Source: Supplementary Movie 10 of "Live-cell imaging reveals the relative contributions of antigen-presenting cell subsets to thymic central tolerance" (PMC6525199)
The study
The authors overlay labelled mouse thymocytes on live thymic slices and use two-photon microscopy to follow their movement, their calcium signalling and their contacts with antigen-presenting cells in the medulla.

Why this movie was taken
It belongs to the experiments with a mixed (polyclonal) T-cell repertoire and natural self-antigens, rather than a single T-cell receptor and a model antigen. Wild-type CD8 single-positive thymocytes were put on a wild-type CD11c-EYFP slice, with no added antigen. Dendritic cells are yellow (EYFP). Thymocytes are pseudocoloured by the ratio of the calcium dye Indo1, from purple (low calcium) to white (high); the bar reads 0 to 2. Lines are thymocyte paths coloured by time (see the Time bar); whole paths are already drawn in the first frame. Only cells present for more than 5 min were tracked. Single panel, maximum projection through 40 µm, one image every 15 s; the clock runs from 0 to 12 min 45 s. Scale bar 30 µm (as stated for the matching figure).

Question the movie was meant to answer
How do polyclonal CD8 thymocytes move among dendritic cells, and what does their calcium level do meanwhile?

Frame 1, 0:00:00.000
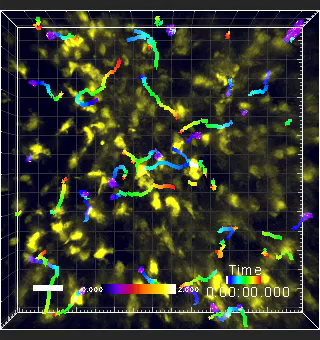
The thymic medulla is where newly selected CD8 thymocytes are screened for self-reactivity before export. They crawl among antigen-presenting cells, scanning self-peptide on MHC class I. Recognition opens calcium stores and then plasma-membrane channels, and a strong enough signal usually slows the cell and can lead to its deletion. Here the CD11c-EYFP dendritic cells form a dense meshwork of plump and elongated bodies, many only a cell or two apart, so a crawling thymocyte should meet one every few minutes. Because the repertoire is polyclonal and no antigen was added, each thymocyte carries a different receptor, and probably only a minority will find a strong ligand. The test is whether those cells reveal themselves by a calcium rise and a change in movement near a dendritic cell.

At the start, most visible thymocytes have a low Indo1 ratio, consistent with cells that are not signalling strongly. A few spots on dendritic cells look high-ratio, notably right of centre, but they cannot be read as calcium yet: a path line crossing EYFP left of centre looks just as pale with no thymocyte on it. The pre-drawn paths forecast mixed behaviour: some thymocytes will travel tens of micrometres, curving past dendritic cells, while others will stay confined.

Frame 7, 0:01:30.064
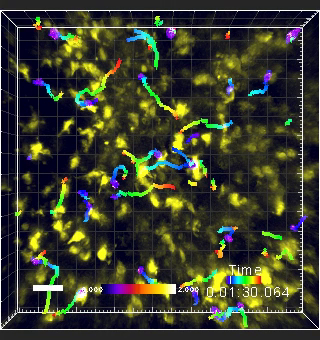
Over these 90 seconds the polyclonal thymocytes mostly keep surveying at a low Indo1 ratio, and they do so at very different speeds. The thymocyte at the right edge of the slice covers roughly 20 µm, most of it in the last minute, and its ratio stays low. Those near the upper left advance only about half a cell length, and the one beside the central dendritic cells hardly moves. It also stays low, so slow movement alone does not mean strong TCR signalling; brief scanning or physical crowding could hold it there.

Two thymocytes at dendritic cells look high-ratio, but neither shows a clear calcium rise. The one at the bright dendritic cell right of centre starts to emerge, and its uncovered part reads low; the pale patch stays where its path crosses EYFP. Near the lower-left edge a dendritic cell shifts several micrometres across a thymocyte that stays put, and the pale area grows with that overlap. The dendritic cell may be probing a paused thymocyte, but overlap hides any calcium response. Other dendritic cells reshape mostly in place. Several thymocytes newly appear, while one just above the bright dendritic cell crawls about 15 µm and disappears, probably by changing depth.

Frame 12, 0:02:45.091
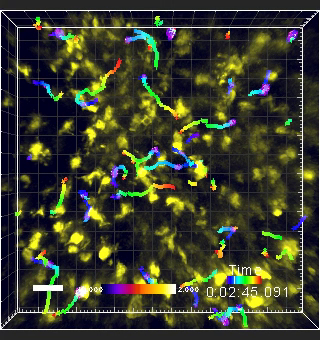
The polyclonal thymocytes now show two outcomes beside dendritic cells: brief contact and a longer stay. The thymocyte at the bright dendritic cell right of centre detaches by about 2:00 and crawls roughly 15 µm away, reading low. The pale patch stays behind on the dendritic cell, where path and EYFP overlap, so it was not this thymocyte's calcium; the cell scanned and left. The thymocyte near the lower-left edge stays against its dendritic cell throughout. Its high-looking area coincides with EYFP, while the small rim outside is mixed, so a modest calcium rise is possible but sustained TCR signalling is not shown.

Elsewhere, surveillance continues at low ratio. A thymocyte at the upper right travels about 14 µm, and the one on the hooked path left of centre, nearly still earlier, advances about 12 µm. Pausing is evidently reversible without a clear calcium rise. The cell at the right edge disappears, probably by leaving the imaged volume rather than dying.

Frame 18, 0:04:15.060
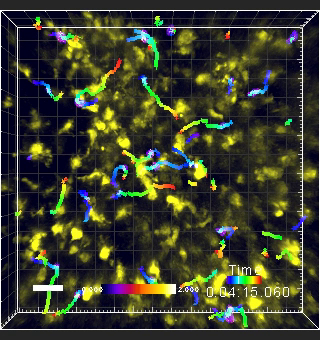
The thymocytes keep exchanging dendritic-cell partners, and the same dendritic cell is scanned by more than one thymocyte. The cell that left the bright dendritic cell right of centre crawls another 20 µm or so at low ratio (roughly 15 µm/min) toward the central dendritic cells. Meanwhile a second thymocyte travels down to that bright dendritic cell, arrives around 3:30, and slows. It reads low while travelling, then is largely lost in the overlap with path and EYFP. The pale patch beside it was already there before it arrived, so arrest at a dendritic cell is supported here but a contact-triggered calcium rise is not.

The lower-left thymocyte shifts about 4 µm along its path as its dendritic cell draws aside. Its apparent high ratio shrinks with the overlap, and most of its uncovered body reads low to mixed. A stay of about three minutes is therefore loosening without evidence of sustained signalling.

Elsewhere, thymocytes along the top and left of centre resume or continue crawling 10 to 15 µm without a clear rise, so most encounters remain non-committal.

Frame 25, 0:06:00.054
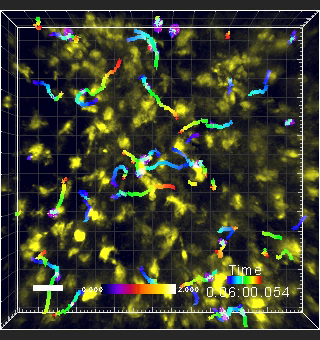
The thymocytes keep circulating between dendritic cells, and the central dendritic cells now become a shared scanning site. The cell that earlier left the bright dendritic cell right of centre crawls another 15 µm or so to the central dendritic cells, arriving by about 5:30. A neighbour moves in from above by about 8 µm, so one dendritic-cell cluster probably displays its self-peptides to two different receptors at once.

At the bright dendritic cell it left, the second thymocyte stays for over two minutes. Around 5:00 to 5:15 its body emerges over dark background at the dendritic cell's upper margin and reads low, so this is prolonged contact or close apposition without a visible calcium rise. Other cells look pale only where path lines or EYFP cross them. The lower-left thymocyte, which had stayed at its dendritic cell for minutes, now crawls about 10 µm away from it.

Toward the lower right, a thymocyte appears beside a dendritic cell at about 4:45 and leaves slowly, mostly low. Others appear and vanish elsewhere, probably by moving through depth.

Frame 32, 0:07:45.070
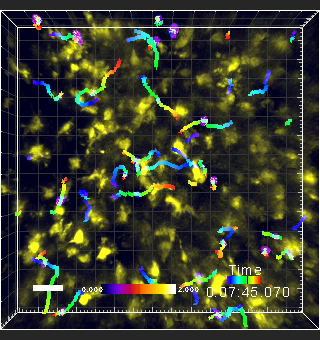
One dendritic cell near the lower-right edge gains several scanners as the thymocyte traffic reshuffles. Two thymocytes come into view beside it by 7:00 and a third nearby by 7:15, probably crawling up or down into the imaged depth. All are low-ratio on first appearance, and over the next 45 seconds the first two shift only about 5 to 8 µm. The lower one comes to look paler, but it now lies over its path and the dendritic cell's edge, so I would not call this a calcium response.

The central meeting loosens: only one thymocyte is now clear there, displaced about 10 µm, so shared scanning did not become a lasting arrest for both cells. At the bright dendritic cell to its right, the second thymocyte creeps about 5 µm toward the right flank and still reads low where uncovered. It has probably been there over four minutes, unlike the earlier visitor. A newcomer just below, in view from about 7:00, stays nearly still and mostly low.

At the lower left, the thymocyte that left its dendritic cell crawls another 13 µm. Nearer the left edge, another resumes crawling, covering about 14 µm without a convincing rise.

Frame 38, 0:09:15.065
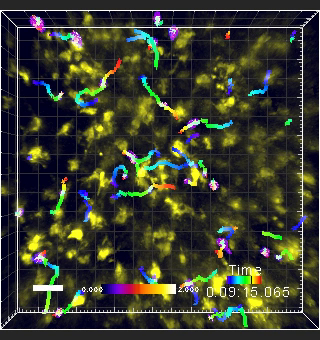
Most polyclonal thymocytes keep releasing dendritic cells rather than accumulating on them, but one stays. The group beside the lower-right dendritic cell breaks up: the thymocyte that had looked paler crawls about 12 µm away from the dendritic cell, a second disappears, probably through depth, and the third hardly moves. The pale appearance therefore did not lead to the stable arrest expected of strong self-recognition.

At the bright dendritic cell right of centre, the second thymocyte slides another 6 to 7 µm down the right flank, staying within a few micrometres of the EYFP. It has probably remained for more than five minutes, without a calcium rise where it can be read. A new thymocyte profile appears on the lower-left flank at 9:15, so one dendritic cell may engage two receptors at once. The neighbour just below drifts about 5 µm and remains mostly low outside its own path.

Elsewhere, the thymocyte on the upper-left hooked path and the one below the central dendritic cells crawl 13 to 15 µm, consistent with continued surveillance without a stop signal.

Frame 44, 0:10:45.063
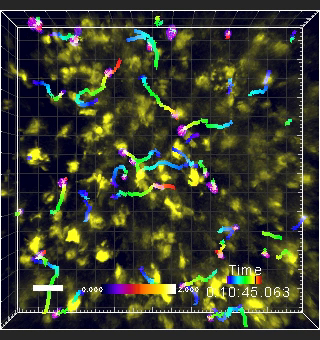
The thymocytes are still swapping dendritic-cell partners. A thymocyte crossing the area above the centre crawls about 15 µm to the edge of a dendritic cell by 10:15 and is still there 30 seconds later. Its mixed ratio overlaps EYFP and its own path, so this may be scanning or the start of a stop. The cell next to it moves about 12 µm, rounds up and reads low, so slowing again needs no clear calcium rise. The thymocyte on the upper-left hooked path continues another 12 µm.

At the bright dendritic cell right of centre, the lower-left visitor is gone by 10:30 after about a minute, while the thymocyte on the right flank hardly moves and reads low. The cell just below also stays nearly in place and mostly low. Several crawling thymocytes look less pale together, which reflects the changing time-coded path beneath them; unrelated receptors would hardly stop signalling in step.

At the lower right, the cell next to the dendritic cell is gone by 9:45. In the cluster to its left, most of the signal vanishes between 10:30 and 10:45, either because cells left the imaged depth or because segmentation failed; no fragmentation suggests death.

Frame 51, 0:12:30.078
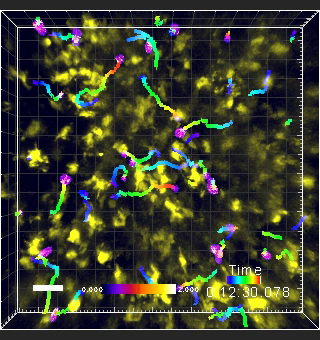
The polyclonal thymocytes end the movie still surveying, with movement and arrest side by side and no convincing sustained calcium rise. The upper-left hooked-path thymocyte and the one below the central dendritic cells each crawl about 17 µm, roughly 10 µm/min, and read mostly low at the end. The latter looked pale over its path but reads low beyond it, strengthening the path-overlap explanation.

The longest stay is at the bright dendritic cell right of centre: the thymocyte on its right flank shifts only 2 to 3 µm, has probably been beside the dendritic cell for about nine minutes, and still reads low. The cell just below now adjoins it in projection. Prolonged association can thus occur without a visible calcium rise. The thymocyte above the centre also remains at its dendritic cell, for over two minutes, though its mixed ratio overlaps EYFP. Its rounded neighbour is equally slow and low.

At the lower left, the thymocyte that crawled away from its dendritic cell lingers near the lower edge with a mixed ratio, while a later arrival above it elongates, shifts several micrometres and reads low. In the lower-right cluster, two adjoining bodies reappear by 11:15 in nearly the same place and persist, so failed segmentation explains their loss better than exit. Strong self-recognition may be too rare to capture here.

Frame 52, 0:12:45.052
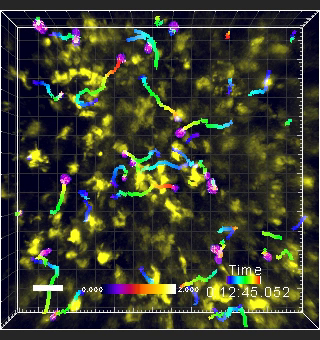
The thymocytes barely change in this last 15-second step: most shift by no more than 1 to 2 µm, and no new calcium rise appears. The thymocyte above the centre remains at its dendritic cell, its rounded neighbour stays low, and the adjoining pair at the lower right persists, so these slow states continue without declaring themselves as strong self-recognition.

Three thymocytes vanish in this single step, one near the top right, one just above the lower-right pair and one near the bottom. None swells or fragments first, so exit from the imaged depth or failed segmentation is more likely than death.

Over the whole movie, polyclonal CD8 thymocytes alternate crawling and pausing among dendritic cells, mostly at low calcium. Brief or weak self-peptide signals could still be hidden by path and EYFP overlap; detecting them would need the raw Indo1 ratio measured during and outside contacts, across many cells.

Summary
CD8 single-positive thymocytes crawl through the medulla, testing self-peptides on antigen-presenting cells. In other thymic slices, a strong TCR match brings rapid calcium flux and migratory arrest (PMC3660248). Here, thymocytes mostly surveyed at a low Indo1 ratio, alternating crawling (up to about 15 µm/min) with pauses. CD11c-EYFP dendritic cells largely stayed in place and reshaped, so the moving thymocytes did most of the partner changing.

One thymocyte left the bright dendritic cell right of centre by about 2:00 and reached the central dendritic cells by about 5:30. A second arrived at the first dendritic cell around 3:30, then slid slowly around its upper margin and down its right flank, probably staying beside it until 12:45. It read low wherever it was uncovered. The lower-left thymocyte stayed with its dendritic cell until about 3:30, then crawled some 25 µm to the lower edge by about 8:15. Between 7:45 and 12:45, the upper-left hooked-path thymocyte advanced about 45 µm. No convincing sustained calcium rise emerged, and no death was visible.

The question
The movie answers partly: movement clearly, calcium more tentatively. Polyclonal CD8 thymocytes move heterogeneously. Some pass dendritic cells, some pause and resume, and a few remain nearby for minutes. Departure from the bright dendritic cell shows between 0:00 and 2:45, continued crawling between 7:45 and 12:45, and prolonged association on the bright dendritic cell's flank from about 4:30 to 12:45. Calcium appears mostly low during both crawling and pausing: away from paths and EYFP, only about 2 to 5% of measured thymocyte pixels looked high, against 33 to 50% in the paper's antigen-containing OT-I slice (Movie 1), although display settings may differ. The apparent high ratio at the bright dendritic cell is a path line over EYFP. The one at the lower left followed EYFP overlap, so a modest rise there remains possible. Projection cannot prove contact, and one short movie cannot tell whether dendritic cells cause rare signals or how frequent these are.

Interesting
First, the bright dendritic cell received successive thymocytes (0:00–2:00, from 3:30, and 9:15–10:15), and one probably stayed about nine minutes at low ratio. It may be a preferred scanning site, perhaps through chemokines or adhesion, or simply lie on their routes; the long stay could be adhesion, a weak ligand or confinement. Sequential visits are fairly secure; attraction is speculative. Compare visits with randomised paths, then block integrins or CCR7, which promotes medullary accumulation of mature CD8 thymocytes (PMC10325719).

Second, the thymocyte just below that dendritic cell moved only about 8 µm from 7:00 to 12:45, beside little visible EYFP. It might be engaging an unlabelled medullary epithelial cell or B cell, or be trapped or unhealthy. The slowing is clear; the partner is unknown. Label epithelial and B cells, add a viability dye, and measure raw Indo1 ratios in three dimensions.

Third, two adjoining thymocytes persisted at the lower right from 11:15 to 12:45. They may share a hidden antigen-presenting cell, touch each other, or merely overlap in projection. Confidence is low. Three-dimensional contact analysis with membrane labels, followed by MHC class I blockade, would separate these possibilities.

